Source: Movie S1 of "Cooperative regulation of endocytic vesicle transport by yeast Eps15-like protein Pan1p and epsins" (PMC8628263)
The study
The authors delete the actin-binding regions of endocytic coat proteins in living budding yeast, singly and in combination, to test what these regions do in endocytosis. The proteins are Pan1p (Eps15-like), Sla2p (Hip1R homolog) and Ent1p/Ent2p (epsins).

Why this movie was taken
It compares two strains side by side, as labelled in the frames. Left: wild type (WT). Right: pan1ΔABD ent1ΔACB ent2Δ, in which Pan1p lacks its actin-binding domain, Ent1p lacks its actin cytoskeleton-binding domain, and the ENT2 gene is deleted. Both express Abp1-GFP (shown in grey), a marker of actin patches, which the authors take to be endocytic vesicles. Widefield fluorescence, 100× objective, cells grown at 25 °C. Frames are 0.5 s apart; the printed clock runs from 0.0 to 29.5 s. The file holds more frames than distinct images, so some repeat. According to the caption, arrowheads mark example Abp1-GFP signals in each cell. No scale bar is visible in the frames supplied.

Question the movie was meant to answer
How does the Abp1-GFP signal behave over time in the mutant compared with wild type?

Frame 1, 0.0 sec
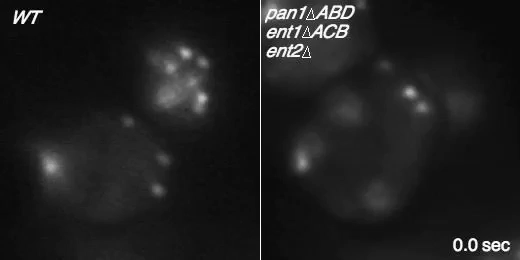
Budding yeast take up plasma membrane at cortical sites where a coat gathers first and a short burst of branched actin then bends the membrane inward against high turgor. From other work, Arp2/3 builds this network, Abp1p binds its filaments, and Sla2p, the epsins and Pan1p connect coat to actin. In wild type, Abp1 typically stays about 10 to 20 s, first near the membrane, then moving inward as the vesicle pinches off, and disappearing as the actin disassembles. Abp1-GFP therefore reports the actin phase, not the earlier coat phase. The mutant lacks actin-binding regions of Pan1p and Ent1p, plus all of Ent2p, so the movie tests whether actin can still pull the coat inward and then be taken apart on time.

At the start, both strains assemble actin at discrete cortical sites. The large wild-type cell carries a few patches along its edge, while the small neighbouring cell body, probably a bud, is crowded with them, as expected where growth is polarized. The mutant cell also has compact patches at its edge, including a bright adjacent pair, so these deletions do not abolish actin recruitment. Its broader, dimmer spots are probably patches out of focus. One frame cannot show lifetime or inward movement, so no defect can be judged yet.

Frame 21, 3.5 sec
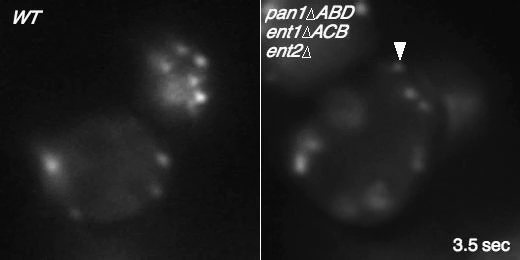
Both strains are turning over actin at separate sites, some starting a burst as others end one. In wild type, the patch on the large cell's edge facing its small neighbour dims, shifts slightly and is lost by 3.0 s, as expected when a vesicle has pinched off and cofilin and its partners strip its actin. A new patch appears on the opposite edge.

The mutant also starts new bursts: Abp1 gathers faintly at the arrowhead from about 2 s, beside an older patch that fades away, and more appears along the nearby flank and next to the bright patch on the far side. Arp2/3 activation therefore still works, probably through Las17 and the type I myosins. The bright pair loses much of its signal with little visible inward movement. Because other patches brighten meanwhile, bleaching alone cannot explain this; disassembly is likely, though drift out of focus remains possible. The marked patch, caught at its birth, can now be timed.

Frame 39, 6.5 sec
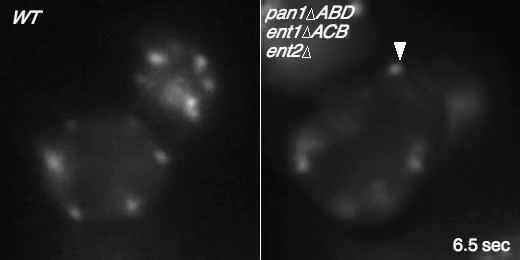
Actin assembly and disassembly continue side by side in both strains. In wild type, the large cell starts a new patch on the edge away from its small neighbour at about 4 s and builds it steadily to 6.5 s, while a patch further along that edge fades by about 5 s. In the small cell body, one patch moves outward, from over the body to its side edge between about 3.5 and 5.5 s, and dims from about 5 s. Neighbouring patches stay put, so this is a mobile patch rather than drift of the whole body. Actin on a released vesicle could do this, but the direction is opposite to internalization, so it cannot be counted as an inward event.

In the mutant, the marked patch keeps gaining Abp1, so Arp2/3 is probably still adding branches about 4.5 s after its birth. It remains at the cell edge, which is not yet abnormal at this age. The two neighbouring flank patches fade together by about 5.5 s without visible inward movement, while a patch further along brightens. Actin removal thus probably still works at some sites, but these two could be failed invaginations, vesicles moving along the viewing axis, or patches leaving focus.

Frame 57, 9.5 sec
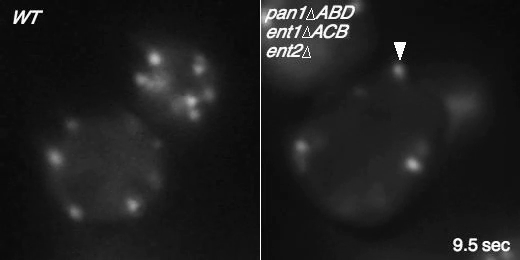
In wild type, the large cell finishes one actin burst while keeping others going. The patch on its flank nearer the small neighbour dims from about 7.5 s and is essentially gone by 9.0 s, having shifted slightly along the edge rather than clearly inward. Such a fast end fits actin stripping after scission, though a vesicle leaving focus would look similar. A weak patch on the far side slowly gains Abp1, and the two patches on the edge away from the neighbour persist. In the small cell body, a diffuse cloud resolves into separate patches, probably as actin enters the focal plane.

The mutant still switches sites on and off. One flank patch becomes much brighter and more compact by 8.5 s, while on the opposite flank one patch fades as its neighbour strengthens. Two blurred patches also fade, so actin removal is not generally blocked. The marked patch, about 7.5 s old, has shifted only slightly and stays near the edge. That age is still normal, so it does not yet show a delay.

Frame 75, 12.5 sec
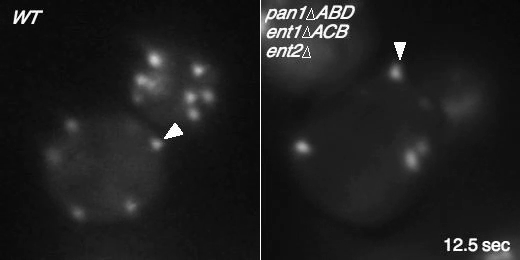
In wild type, a new actin burst begins that can be timed from its birth. Abp1 is barely detectable at the newly marked site facing the small neighbour at 9.5 to 10 s, then builds steadily into a compact patch by 12.5 s, probably as Arp2/3 adds branches around a forming invagination. It stays at the edge, as expected this early. Meanwhile, a bright patch on the far side of the large cell dims, mostly after 11.5 s, and is almost gone by 12.5 s, with no clear inward path. Disassembly or departure from focus would both fit.

In the mutant, the marked patch is now about 10.5 s old and still gaining Abp1. From about 10 s it creeps slowly inward, by roughly 3% of the cell's width, without detaching. This could be a slow invagination or actin growing inward from a coat that stays put, and its age is still within the normal range. Of the neighbouring pair on one flank, one member is lost while the other stays bright; on the opposite flank, the bright patch elongates and its weaker neighbour gains Abp1. Initiation and loss thus continue in the mutant.

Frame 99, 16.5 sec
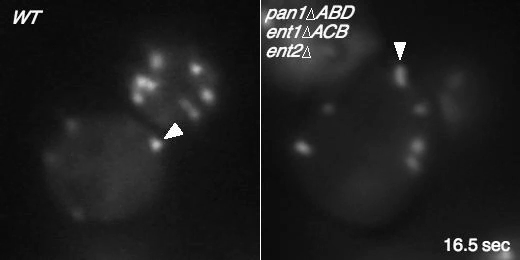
Wild type now shows the expected end of an endocytic event. On the edge away from the small neighbour, the patch that started at about 4 s dims from 13.0 s, shifts inward and is lost by about 15.0 s, consistent with vesicle release followed by actin stripping. Its life of about 11 s fits the 13 ± 3 s reported for Abp1 in wild type (PMC4775215). In the small cell body, a fading patch shifts a little and stretches toward an edge neighbour, so its path is not clearly inward. The marked wild-type patch, about 7 s old, stays bright, round and at the edge, so its actin has not begun to come apart.

The mutant's marked patch, about 14.5 s old, does not detach or vanish. It continues its slow inward creep and, from about 13.5 s, lengthens into a streak almost twice as long as wide, with its outer end still at the cell edge. This may be a short actin tail growing inward with a weak grip on the coat; the study's Abp140 movie marks an actin tail in this genotype. A slowly moving invagination or a second overlapping patch would look similar. A patch on one flank also elongates inward over the same seconds. On the other flank, an older bright patch weakens while its neighbours gain Abp1, and a faint new patch appears across the cell, so initiation remains active.

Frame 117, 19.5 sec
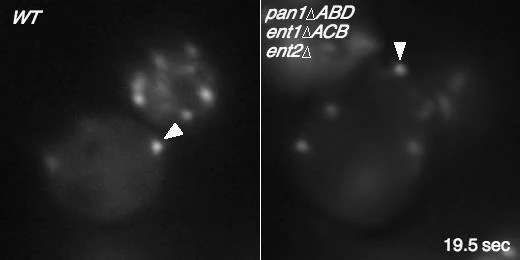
In the mutant, the marked actin structure loses its inward extension without visibly releasing a vesicle. The streak persists to about 17.0 s, then tilts and shortens, leaving a compact Abp1 patch at the cell edge by 19.0 s. The flank patch that had also elongated inward shortens within the same second or two. Actin that is poorly gripped by the coat may collapse or lose its inner part, or an invagination may retract, as described in yeast dynamin mutants with a scission defect (PMC4386032). Loss of an overlapping patch would look similar, and because two distant patches lengthen and shorten together, a slight focus change may contribute. In the adjoining cell body, a diffuse signal has sharpened into elongated patches, which also suggests some change of focus. At about 17.5 s old, the marked patch is near the upper end of the usual range but not yet clearly delayed. One member of the nearby flank pair fades out after about 17 s, so actin removal continues.

In wild type, one patch in the small cell body separates from its neighbour by 17.5 s, moves inward and disperses by 19.0 s, as expected after scission. The marked patch, about 10 s old, stays bright and has moved only slightly.

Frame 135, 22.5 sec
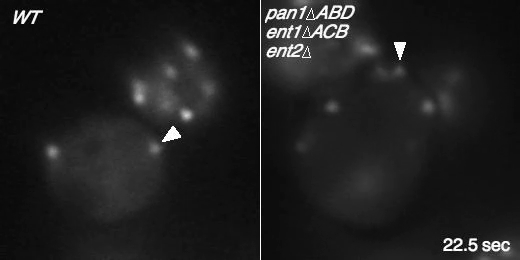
In wild type, the marked endocytic site enters its disassembly phase. Its Abp1 signal falls from about 21.0 s and, by 22.5 s, the dim patch has moved slightly inward, about 13 s after its birth. This fits scission with cofilin-driven actin removal, though the movement is too small to prove release. In the small cell body, a diffuse signal condenses into one patch that travels inward while dimming, a clearer late-stage event. On the large cell's far edge, a weak patch fades and a new one nearby brightens within about 1 s.

In the mutant, the marked patch is dimmer but still at the edge at about 20.5 s old, now just beyond the usual range. A second Abp1 focus grows beside it from about 21 s, linked by faint signal; this could be renewed actin assembly at a stalled site or an independent neighbouring event. Two flank patches fade almost in place while two others brighten, so turnover continues without clear inward release.

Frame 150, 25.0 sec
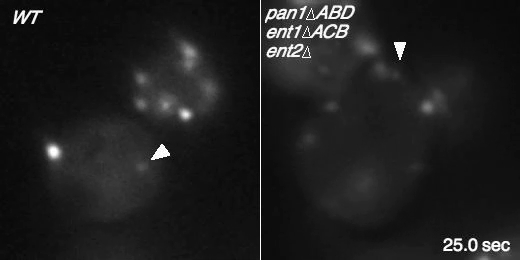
In wild type, the marked actin patch now leaves the cortex, which supports the release that was uncertain at 22.5 s. As its Abp1 fades, it moves away from the edge, with the largest step between 24.5 and 25.0 s, and ends as a faint spot inside the cell about 15.5 s after its birth. This order fits scission, then actin stripping from a freed vesicle. On the far edge, the recently started patch brightens strongly without moving, so its network is still growing. In the small cell body, a touching pair separates into two dimmer patches.

In the mutant, the marked patch weakens to a trace by 25.0 s, about 23 s after its birth, with only a slight inward shift. Its actin is therefore removed, but later than at the marked wild-type site and without comparable inward travel. The neighbouring focus persists as the marked one fades, so it may be a separate event or renewed assembly. One flank patch fades in place, another gains Abp1, and a faint new one appears by 24.5 s.

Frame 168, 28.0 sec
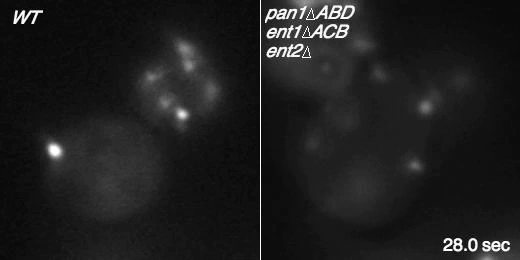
Both marked events are now complete and can be compared. In wild type, the freed patch loses its last detectable actin by 25.5 s, about 16 s after birth. In the mutant, a trace of Abp1 lingers near the cortex through 26.5 s and is all but gone by 27.0 s, giving a lifetime of about 25 s with little net inward travel. At this site, losing the coat's actin-binding regions probably makes actin force less effective and delays scission or the disassembly that follows, although one pair of patches cannot establish the strain difference. The mutant's neighbouring focus outlives the marked patch, so the two are at least partly independent.

Not every mutant patch is slow. One that started on the flank at about 14.5 s fades in place and is down to a trace by 28 s, about 13 s later, which is a normal lifetime without visible inward movement. The mutant's youngest flank patch builds steadily at the edge, so initiation remains intact. In wild type, the far-edge patch stays bright and nearly still. In the small cell body, one patch disappears while another blurs and is replaced by a more compact patch deeper inside, either the same actin moving inward or a different patch entering focus.

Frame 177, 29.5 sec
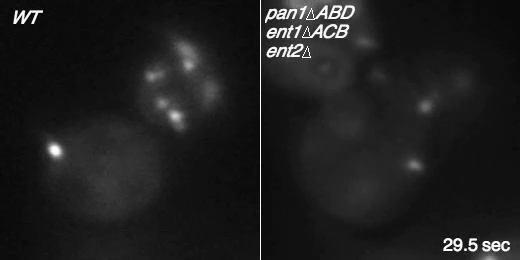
The wild-type cells are still building and rearranging actin when the movie ends. The large cell's far-edge patch, about 8 s old, stays almost still, as the marked wild-type patch did at that age. Its Abp1 signal is so bright that it saturates the display, so whether it is still gaining actin cannot be read. In the small cell body, the brightest patch dims a little and shifts mostly along the edge, while a weaker Abp1 focus strengthens on its outer side. This is probably a second site starting close by, though one network changing shape would look similar.

In the mutant, two compact patches hold their place on one flank, while a faint patch on the opposite flank is lost by 29.0 s and another near the adjoining cell dims. Actin is still removed at these sites without visible inward movement, although loss of focus could contribute. The persistent patches outlast the recording, so their full lifetimes remain unknown. Overall, the mutant still starts and clears actin patches, some of them on a normal schedule; the slow marked event, which ended with little net inward travel, suggests weaker coupling of actin force to the coat.

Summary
Budding yeast endocytosis uses branched actin, built by Arp2/3, to pull coated membrane inward against turgor. From other work, Pan1p, Sla2p and the epsins connect the coat to actin. Abp1-GFP reports only the actin phase. Both strains kept starting and clearing patches throughout, so the mutations block neither actin assembly nor its removal.

In wild type, the marked site gathered Abp1 from about 9.5 s, stayed compact at the edge, dimmed from about 21 s, moved inward from about 22.5 to 25.0 s and vanished by 25.5 s. This order fits invagination, scission and actin stripping from a freed vesicle. In the mutant, the marked patch appeared at about 2 s, crept inward from about 10 s and stretched into a streak between 13.5 and 17 s, became compact again at the edge by 19.0 s, then faded near the cortex and was all but gone by 27.0 s. Actin there probably pulled less effectively on the coat because two of its links were weakened and Ent2p was missing.

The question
The movie answers partly. The marked mutant Abp1-GFP signal lasted about 25 s, against about 16 s in wild type and a published wild-type mean of 13 ± 3 s (PMC4775215). The marked wild-type patch ended well inside the cell, about 15% of the cell's width deeper than it began. The mutant patch reached inward by about half that fraction, but returned to the edge and faded there. The clearest evidence is the elongated mutant patch beside the compact wild-type one at 16.5 s, and the wild-type patch inside the cell at 25.0 s while a mutant trace remains near the edge. Delayed, less productive internalization is the likely reading of this site. However, the marked patches are chosen examples. Three other wild-type patches on the large cell lasted about 10 to 15 s, and three other mutant patches about 13 to 17 s, fading with little inward movement. Others outlasted the recording, and widefield focus hides movement along the viewing axis. Strain-wide lifetimes and movement need many tracked patches.

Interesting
Two mutant patches lengthened inward by about 16.5 s and were compact at the edge by 19.0 s. They may be short actin tails slipping from the coat, and the study's Abp140 movie marks an actin tail in this genotype; a retracting invagination or overlapping patches are possible. Both changed together, so a slight focus shift may contribute. Confidence: moderate for the shape change, low for the cause. Test: image Abp1 with Sla1 or Sla2 in two colours, and use electron tomography.

Actin returned to similar cortical regions in both strains: on the wild-type far edge (9.5 and 25.0 s) and on a mutant flank, where a patch lost by about 19 s was followed from about 24 s by a new one at nearly the same place. A new focus also arose beside the marked mutant patch at 21 s. These could be endocytic hotspots or, in the mutant, renewed assembly on a stalled coat. Confidence: low. Test: track an early coat marker such as Ede1 to see whether one coat gains actin twice.

The wild-type small cell body is crowded with patches, whereas the mutant's adjoining body looks diffuse until about 15 s and then shows only a few blurred, elongated ones. Polarity could differ, but cell-cycle stage or focus may explain it. Confidence: low. Test: count patches in z-stacks of bud-size-matched cells.

